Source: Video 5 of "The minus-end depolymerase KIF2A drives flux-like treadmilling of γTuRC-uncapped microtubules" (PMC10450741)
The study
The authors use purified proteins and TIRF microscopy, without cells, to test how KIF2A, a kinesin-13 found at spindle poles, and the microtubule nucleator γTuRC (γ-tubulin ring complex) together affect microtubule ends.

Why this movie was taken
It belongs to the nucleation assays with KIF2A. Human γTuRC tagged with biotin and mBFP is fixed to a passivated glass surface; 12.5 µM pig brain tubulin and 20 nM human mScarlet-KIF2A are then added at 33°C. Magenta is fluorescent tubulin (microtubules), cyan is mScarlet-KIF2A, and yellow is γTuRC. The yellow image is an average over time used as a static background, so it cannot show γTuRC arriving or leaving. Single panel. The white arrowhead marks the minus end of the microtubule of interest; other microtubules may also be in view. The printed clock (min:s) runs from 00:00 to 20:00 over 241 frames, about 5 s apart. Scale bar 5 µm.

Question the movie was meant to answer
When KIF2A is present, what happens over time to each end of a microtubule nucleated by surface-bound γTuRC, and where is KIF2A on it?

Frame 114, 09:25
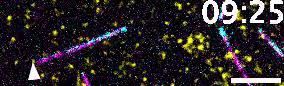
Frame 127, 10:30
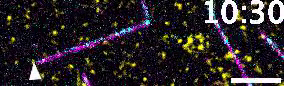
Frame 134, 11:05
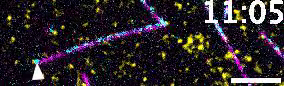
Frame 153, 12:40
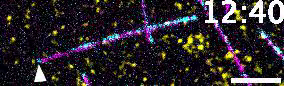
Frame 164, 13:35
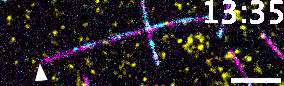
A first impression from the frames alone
Minus end holds about 10 min, then erodes slowly for 10 min while the plus end of the same polymer grows. Frames: tubulin begins beside γTuRC until about 10:25, then its start and the marker move inward with no visible lasting regrowth, about 1.3 to 1.7 µm by 20:00. Tubulin patches farther along shift by no more than about 0.3 µm, so most of this is loss of tubulin and not sliding. Knowledge: plus-end collapses in the same solution run at 10 to 20 µm/min, so this loss is far slower than a catastrophe of GDP lattice. Inference: loss of γTuRC protection opens the end to slow removal by KIF2A, giving treadmilling-like, flux-like behaviour from one motor and one nucleator. This is probably the main result of the movie. The long lag suggests that uncapping limits the rate.

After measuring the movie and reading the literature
Microtubule slips its cap and erodes slowly
In one microtubule, the minus end stays beside the complex that started it for about nine to ten minutes, then gathers the motor KIF2A and shrinks by about 1.5 µm while the other end mostly grows; the paper already reports and explains this event.

Three needed tests cannot be run on this movie: γTuRC cannot be seen leaving (the yellow layer is a time average), there is no enzyme-dead KIF2A, and the order of KIF2A arrival and release is hidden by the arrowhead and noise. What follows concerns one marked microtubule.

Its minus end stays beside the γTuRC from about two minutes until 9-10.5 minutes (slope 0.0 nm/s). The tubulin fit puts release at 8:55, the authors' arrowhead at 10:20-10:30. The end then recedes 1.54 µm at a mean of 2.5 nm/s, or 1.8 nm/s by the KIF2A peak. KIF2A signal rises from about 16 to 54 units and follows the end, although enrichment over the lattice becomes weak late on. Tubulin marks move about 0.03-0.13 µm by frame 200 while the end moves about 1.1 µm, so this is mainly loss of tubulin. The plus end grows at 32 nm/s in two clean phases and suffers catastrophes; it grows on balance.

Some results limit this. The microtubule shifts sideways unequally along its length, while one neighbour hardly moves, so simple stage drift does not explain it. A neighbour on the right shows a 0.44 µm edge shift, perhaps half of it lattice movement, without a clear KIF2A rise. I leave it open.

In Video 4, 0 of 7 ends without KIF2A and 0 of 9 scored ends with 20 nM retreat after a drift correction fitted to the same ends; a tenth could not be scored. This small sample fits rarity but cannot measure it. Four arrowheads in Video 3 move at 13-16 nm/s, and the right one in Video 7 holds about 6.5 minutes before moving at 24 nm/s. Those are the authors' arrowheads; my own edge test in Video 7 failed.

The paper reports the event and shows what appears to be this microtubule in Fig. 4J. Its counts, not mine, link release to KIF2A: a few percent with it, 0 of 256 without. Its Fig. 3C puts minus-end collapse without KIF2A near 1000 nm/s.

The first reader's observation holds. The treadmilling explanation is the authors' own. That uncapping limits the rate, and that KIF2A causes rather than follows it, remain untested here. The slower rate of this end against seed-grown ends is a weak lead: one event, different tubulin, and a counterexample in Video 7.

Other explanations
1) Sliding or drift: marks move about 0.03-0.13 µm against about 1.1 µm for the end by frame 200. As main cause under 3%. But the microtubule does move sideways by 2-5 px, unequally along its length, and a neighbour moves by only 0.1 px, so this is not plain stage drift as I first wrote; bending or pivoting is likely.
2) Minus-end catastrophe without KIF2A: Fig. 3C shows about 1000 nm/s at 0 nM. Under 3%.
3) Bleaching or focus: the edge moves with a KIF2A line. Under 3%; late tubulin amplitude is no evidence because of the crossing.
4) γTuRC, whole or partial, leaves with the polymer: whole-complex detachment does not predict tubulin loss; a remnant cannot be tested. About 3-5%.
5) Trigger: spontaneous uncapping with KIF2A acting only afterwards, about 25%. The paper's zero releases without KIF2A argue against it; this movie cannot decide.

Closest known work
PMC10450741 (opened): nearest; same movie, event and explanation. Nothing in the main finding is left as new.
PMC10940162 (passages opened): CAMSAP2/3 release microtubules from γ-TuRC, CAMSAP3 with a 50-350 s delay; minus ends then grow, not shrink.
PMC9930161 (passages opened): γ-TuRC stays on nucleated microtubules for tens of minutes; the long hold, without KIF2A release.
PMC7280788 (abstract only): γTuRC stably caps minus ends.
Arpağ 2020, Goodwin and Vale 2010: not opened; known here only as described in the source paper.

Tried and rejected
Right-hand neighbour in this movie: its edge shifts 0.44 µm over frames 105-236, its lattice about 0.25 µm (r 0.55-0.80, inconsistent), with no clear KIF2A rise at its end. I earlier dismissed this as drift; that is not established, so a second small release is neither shown nor excluded.
V4: raw ends shift by up to 4.1 px (0.7 µm). A fitted common drift vector leaves maxima of 0.23 µm (0 nM, n = 7) and 0.20 µm (20 nM, n = 9). The vector is fitted to the same ends, and the 20 nM ends were compared only from frame 120 on. Drift is not independently proven.
V4 20 nM end e, left out of that fit: its edge moves about 5.5 px (0.9 µm) from first to last frames, reaching almost 10 px mid-movie where crossings spoil the fit. Lattice shifts 4.75 px by frames 101-120 with r only 0.49, later matches fail; no KIF2A tip line seen. Unscored, not a confirmed negative.
V7 tubulin edge independent of arrowheads: test failed. Two plus-end trackers failed.

